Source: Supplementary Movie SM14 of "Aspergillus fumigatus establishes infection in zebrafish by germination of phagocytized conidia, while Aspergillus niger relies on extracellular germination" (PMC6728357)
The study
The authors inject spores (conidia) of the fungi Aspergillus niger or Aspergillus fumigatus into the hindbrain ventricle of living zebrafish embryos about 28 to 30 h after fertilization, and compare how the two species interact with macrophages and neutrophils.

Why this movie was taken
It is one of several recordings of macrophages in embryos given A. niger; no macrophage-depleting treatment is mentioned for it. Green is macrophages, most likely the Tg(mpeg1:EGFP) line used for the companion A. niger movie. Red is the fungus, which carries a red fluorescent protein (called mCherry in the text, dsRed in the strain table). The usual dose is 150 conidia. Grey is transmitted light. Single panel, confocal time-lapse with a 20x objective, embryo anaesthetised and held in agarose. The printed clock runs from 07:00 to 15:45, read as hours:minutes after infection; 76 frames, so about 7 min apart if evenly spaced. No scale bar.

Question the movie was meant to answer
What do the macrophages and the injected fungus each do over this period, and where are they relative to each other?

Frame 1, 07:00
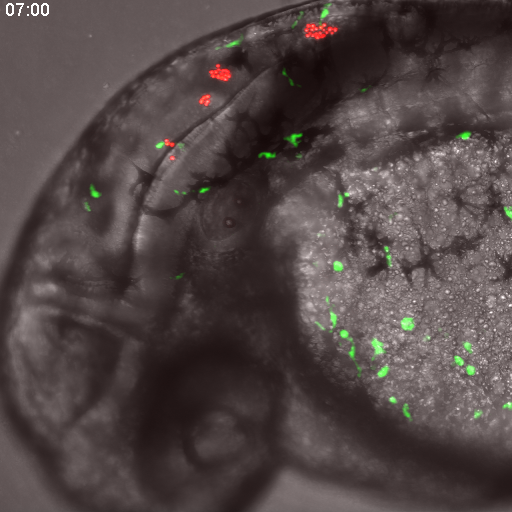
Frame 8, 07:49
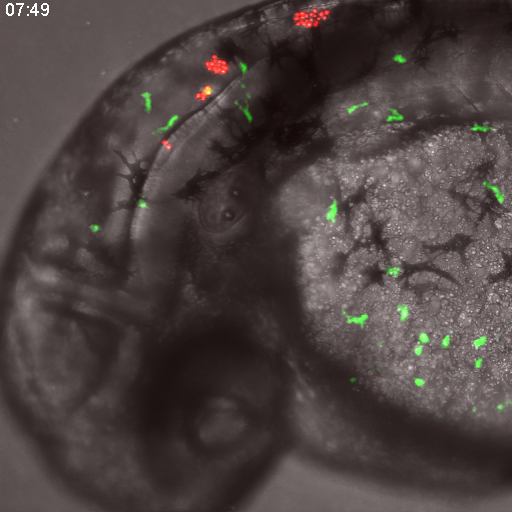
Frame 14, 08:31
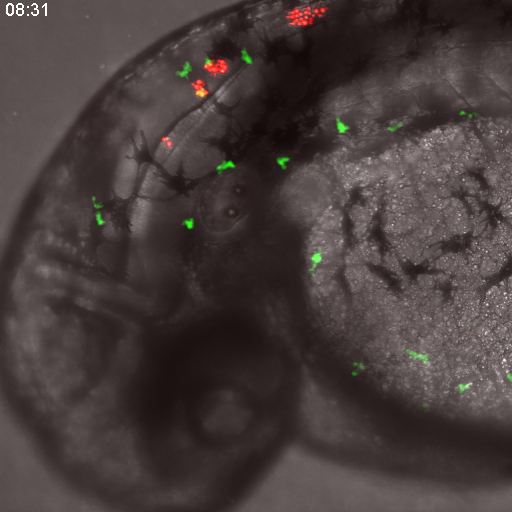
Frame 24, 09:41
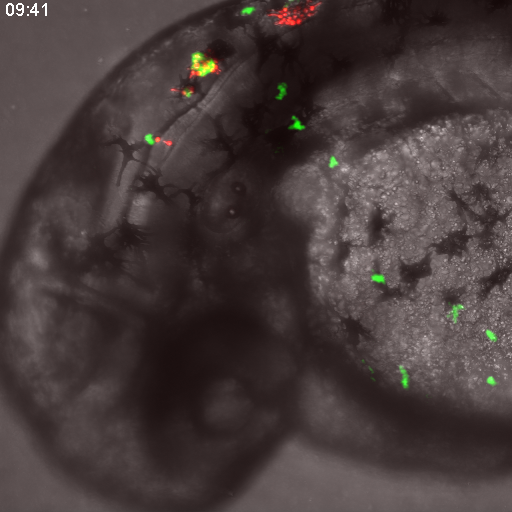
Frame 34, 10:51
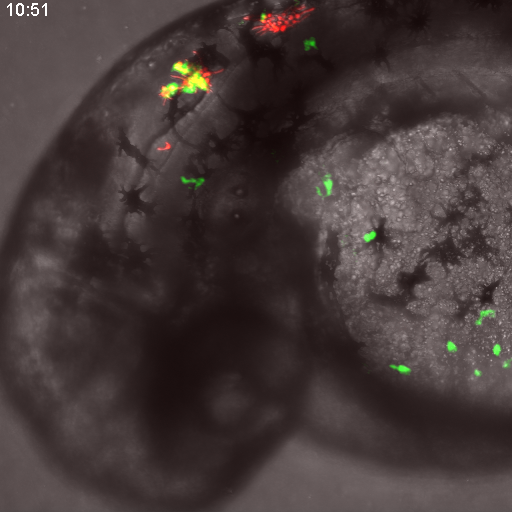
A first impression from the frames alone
Macrophages choose one fungal site for hours and ignore another that germinates at the same time. Seen: the small middle group that received the carried spores has near-continuous macrophage overlap from 07:28. The group beside it is heavily covered from about 09:06. The rearmost cluster is at least as large and bears germ tubes from about 08:03, yet it gets only passing visits until lasting contact at about 11:26. Inference: fungal amount and germination alone do not explain the order of attack. A site already holding a macrophage may draw in more cells by self-amplifying signals between phagocytes, or the rear cluster may be less accessible, for example outside the ventricle or behind a tissue layer.

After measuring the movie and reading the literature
Macrophages cover two spore clumps, neglect another
In one zebrafish embryo, immune cells called macrophages gathered on two neighbouring clumps of Aspergillus niger for hours, while a larger clump farther back, growing its first filaments at about the same time, got only brief visits until over four hours into the recording.

What could not be tested comes first: the movie has no depth information, cells were not tracked, and nothing was perturbed. The cause therefore stays open.

The observation itself holds in one embryo with four fungal groups. Over frames 4-39, macrophages contact the small middle group A in 36 of 36 frames, its neighbour B in 26, the larger rear clump in 7 and the few front spores in 2. By 09:06 about 70% of B's fungal area overlaps macrophage signal; the rear stays at or below 7% in frames 3-39. Germ tubes appear on A, B and the rear within roughly the same half hour by eye. Clump size or germination timing alone therefore does not give the order of attack. Lasting rear contact begins at 11:19, slightly earlier than first reported. Dim cells on the rear clump, focus loss and drift out of view do not explain it.

Why is less clear. B passed from one macrophage to near-complete cover in about half an hour, which looks like local recruitment. But A, occupied first, drew no crowd for over an hour and a half, and lost cover as B gained it. Amplification by the first arrival thus fails at one of two occupied clumps. Before any pile-up, fewer macrophages were already near the rear (15 px of green nearby, against 87 and 58 at B and A), and for about two hours none was counted touching it. Fewer arrivals, or a tissue layer in the way, could be enough. The six brief rear contacts, none lasting, are suggestive but too few (p about 0.08, runs not independent), and some may be cells passing in skin. The late rear cover rises as A/B cover falls, with a line of macrophages joining them at frame 54; spill-over is possible but untracked.

Uneven cover recurs in two of two other wild-type A. niger macrophage movies, clearly in SM15 and weakly in SM1. SM3 with A. fumigatus shows focal clusters too. Late engagement of a neglected large clump was shown only here.

The paper reports incomplete phagocytosis of A. niger and discrete macrophage clusters for A. fumigatus, but does not compare clumps within an embryo; Fig 4 shows other movies. Macrophage clusters around fungal spores in zebrafish are known, as is neutrophil swarming on fungal clusters. I rate this a real, single-embryo case of a known kind.

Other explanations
1. Rear clump less accessible (other layer, or outside the ventricle), about 30%. For: dorsal, posterior position; the early visits are elongated cells that may be passing in skin; no counted contact for about 2 h. Against: all four groups are in transmitted-light focus (blue sharpness: rear 5.7, others 4.4-6.4); it lies above the same floor line; later contact came without visible breach. Depth not measured, so not excluded.
2. Supply and position: fewer cells pass the rear, and the late cells spill over from A/B, about 20%. For: lower ring green before the pile-up; rear cover rises 11:19-13:00 while A+B green falls from its peak near 11:26; a line of macrophages joins them at frame 54. Against: F also had few (30 px), and no cell was tracked from A/B to the rear.
3. Fungal difference between clumps, about 7%. Germination timing looks alike by eye; surface signals untested.
4. Dim macrophage cover from the start, about 3%: green is near zero there. Neutrophils are unlabelled, so their part is unknown.

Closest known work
Nearest opened: PMC6091969 (passages). Same: tight, persistent, dynamic macrophage clusters around Aspergillus in zebrafish hindbrain. Differs: A. fumigatus, followed daily over 5 days; passages read do not compare clumps within one larva.
PMC5874920 (passages): phagocyte clusters around Mucor spores in zebrafish; protection depends on number recruited. Clumps not compared in the passages read.
PMC7184738 (one passage; abstract): human neutrophils swarm on Candida clusters in vitro. Other cell type.
PMC7372224 (abstract only): neutrophil swarms use mutual paracrine reinforcement. A possible mechanism, other cell type.
PMC6728357 (source, opened): as above.
Left as new: only the hours-long difference in engagement between clumps of one embryo, for A. niger, n = 1.

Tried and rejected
Rejected: dim early cover of the rear clump; loss of the rear clump from the field (slight clipping only); a rear clump out of the transmitted focal plane (not a depth measurement). First-arriver rule in its simple form: fails at A. Went against the reading: lower macrophage presence near the rear before the pile-up, about 2 h without any counted rear contact, contact counts not significant. Weak methods: A and B cannot be separated by nearest seed after about frame 27; x-position maps mix groups sharing an x.

